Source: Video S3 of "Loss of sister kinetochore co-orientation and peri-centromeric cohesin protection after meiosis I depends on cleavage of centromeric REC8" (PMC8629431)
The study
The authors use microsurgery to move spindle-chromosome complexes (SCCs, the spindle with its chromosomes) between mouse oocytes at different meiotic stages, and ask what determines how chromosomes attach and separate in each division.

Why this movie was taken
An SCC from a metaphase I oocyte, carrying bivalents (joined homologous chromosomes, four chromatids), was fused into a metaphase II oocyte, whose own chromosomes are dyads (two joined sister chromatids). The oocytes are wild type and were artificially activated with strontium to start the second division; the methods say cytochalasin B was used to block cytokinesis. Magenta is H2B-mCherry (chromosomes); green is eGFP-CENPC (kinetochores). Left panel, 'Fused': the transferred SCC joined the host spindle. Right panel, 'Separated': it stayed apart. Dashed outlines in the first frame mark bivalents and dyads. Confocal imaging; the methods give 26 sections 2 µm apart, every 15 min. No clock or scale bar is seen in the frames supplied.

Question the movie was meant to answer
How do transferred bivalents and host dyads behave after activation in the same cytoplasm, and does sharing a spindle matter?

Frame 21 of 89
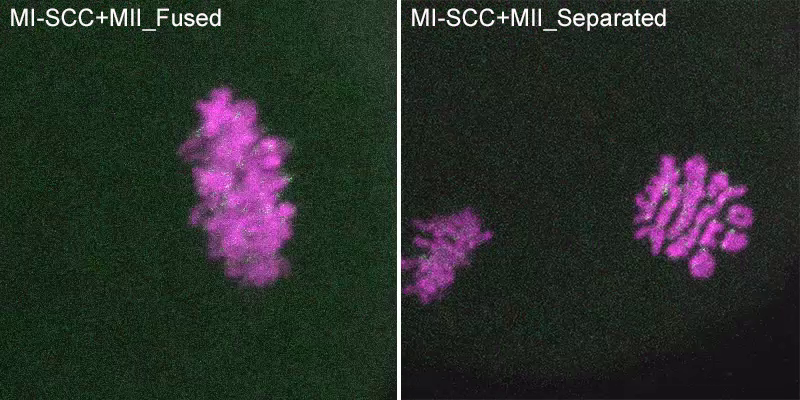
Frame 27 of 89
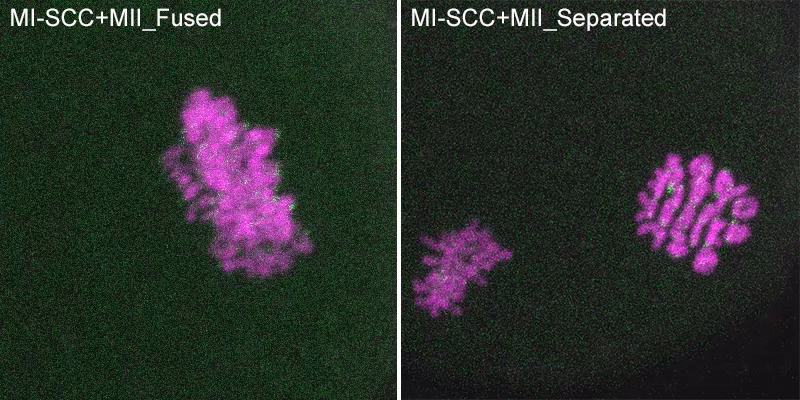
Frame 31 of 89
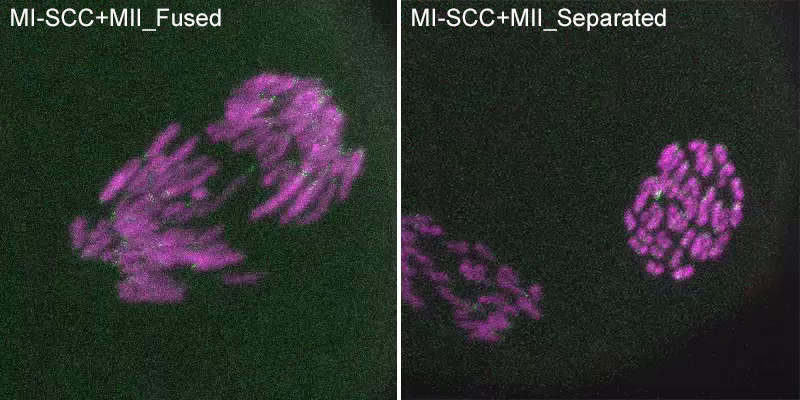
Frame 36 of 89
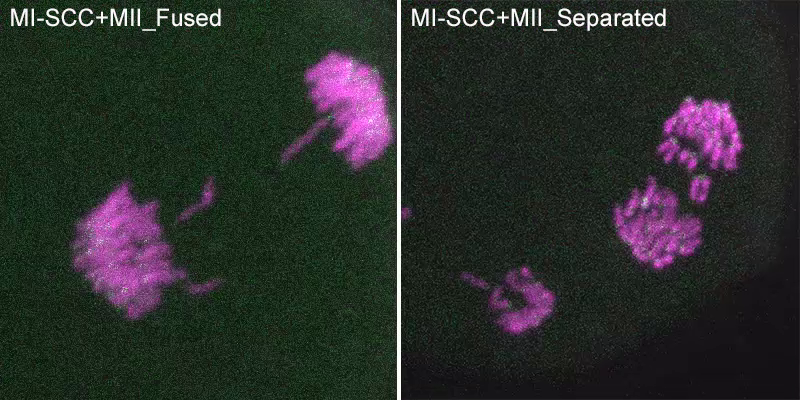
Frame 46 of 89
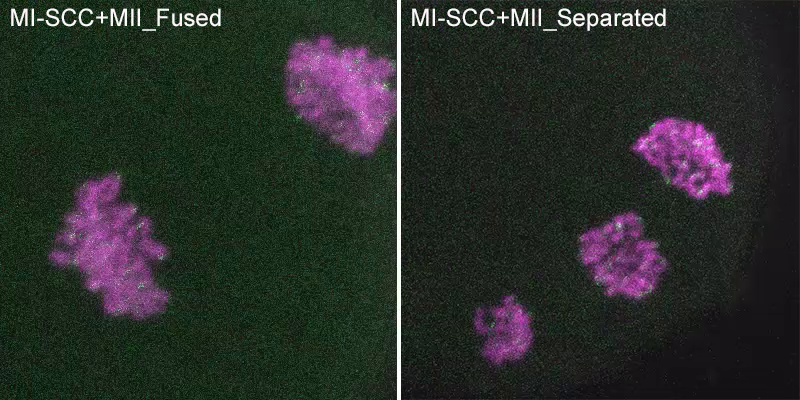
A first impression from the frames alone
Transferred bivalents appear to split into paired-chromatid halves in metaphase II cytoplasm, a meiosis I pattern. Seen: bars present at frame 27 are replaced at frame 31 by more numerous, shorter bodies, many of them paired-looking. At frame 36 some products at a trailing edge are pairs of rods, with eGFP-CENPC toward their shared leading end. Known: in meiosis I sister kinetochores face one pole and centromeric cohesin is protected; in meiosis II sisters part. Inference: co-orientation and centromeric protection probably travelled with the chromosomes and were not reset by the cytoplasm. Crowding prevents a full count.

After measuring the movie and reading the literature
Transferred meiosis I chromosomes keep their own programme
Paired chromosomes moved from a first-division mouse egg into a second-division egg still appear to split the first-division way, into halves that each keep two joined strands, which is what the source paper already reports.

In meiosis I each bivalent is pulled into two dyads whose sister chromatids stay joined near the centromere; in meiosis II the sisters part (established knowledge). Which happens when bivalents are placed in a metaphase II egg that is then activated?

Two limits come first. This is a projected movie, so chromosomes cannot be counted in three dimensions, and it carries no cohesin label. The first reader's cohesin-protection claim is therefore inference as far as these pixels go.

What is seen is real. Frames 31-40 hold two acquired time points. Between frames 26 and 31 the transferred bars become shorter, more numerous bodies, 8-17 pieces becoming 22-39 depending on threshold, with a 9% fall in histone signal. At frame 36 there are two similar-sized groups. Three bodies, one lagging and two at a trailing edge, are resolvable as two rods. All three have kinetochore signal at the leading end only, under three colour corrections. Dyads with co-oriented sister kinetochores should look like this; an intact bivalent should be marked at both ends. Wild-type bivalents dividing in meiosis I cytoplasm give similar products, including a boxy laggard (mmc5 frame 55). In the reciprocal transfer, dyads give thin threads (mmc2).

Several measurements do not help, or point the other way. Leading kinetochores across whole groups were significant in both groups in 6 of 9 settings at frame 36 but 1 of 9 at frame 41. The lagging body's share of signal, 4.7%, is nearer a bivalent's than a dyad's, though crowding inflates it. Some host bodies also look doubled in projection, and the Fused oocyte cannot be read. So this movie supports the claim for three bodies in one oocyte.

The paper supplies the general claim. It reports bivalents becoming dyads while host dyads became chromatids in 12 of 13 fused and 12 of 26 separated oocytes, and concludes that co-orientation and protection persist in metaphase II cytoplasm. Figure 2D is this oocyte; Figure 2E shows spreads of dyads and single chromatids. Cytoplast-fused controls yielded single chromatids and divided as usual. The authors cite the same principle in grasshoppers. Later oocyte work agrees that previous bivalent segregation is required before pericentromeric cohesin can be cut.

Verdict: the first reader read the movie correctly, but this is its headline result. Nothing is left as new.

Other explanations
1. Sisters fully separated but lying side by side (about 3%). For: crowding and projection; some host bodies also look doubled. Against: 3 of 3 pairs share one CENPC end; spreads.
2. The lagging body is an unresolved bivalent (about 7%, that body only). For: looks closed at both ends; 4.7% of summed signal. Against: CENPC at one end only (leading z 12.9-16.0, trailing 0.4-4.8); similar laggard in the MI control.
3. Carried-over donor cytoplasm or donor spindle protects cohesion (about 3%). For: the separated set keeps its own spindle. Against: in fused cases both sets share a spindle yet are reported to behave differently; MI cytoplast fusion left hosts making single chromatids (Figure S2). It concerns cause, so it can coexist with the observation.
4. Display or frame artefact (<1%): frames are repeated, but the frame 30-31 change is a new image and saturation is negligible.

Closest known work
PMC8629431 (source, opened): same oocyte and same conclusion, with spreads and later separase and centromeric-TEV work; nothing is left as new. PMC12436617 (opened): pericentromeric cohesin in oocytes can be cleaved in meiosis II only after previous bivalent segregation; consistent, but uses separase-inhibition mutants, not transfer. PMC8013787 (opened): deprotection at meiosis II needs APC/C activity, not tension; no chromosome transfer in the passages read. Nicklas 1977 and Paliulis & Nicklas 2004 (not opened; known via the source): same principle in grasshopper spermatocytes. PMC4755749 (abstract only): sister kinetochore splitting in human oocytes; different question.

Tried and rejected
Counting by segmentation: 22-39 pieces depending on threshold, cannot tell 40 dyads from 80 chromatids. H2B content as ploidy: ambiguous, and for the lagging body leans toward a bivalent. Resolving two sister kinetochores: not possible, 25-33 foci in all. Group-wide CENPC polarity: not robust. Fused oocyte as a repeat: unreadable for pairing. mmc3: no matching comparison.

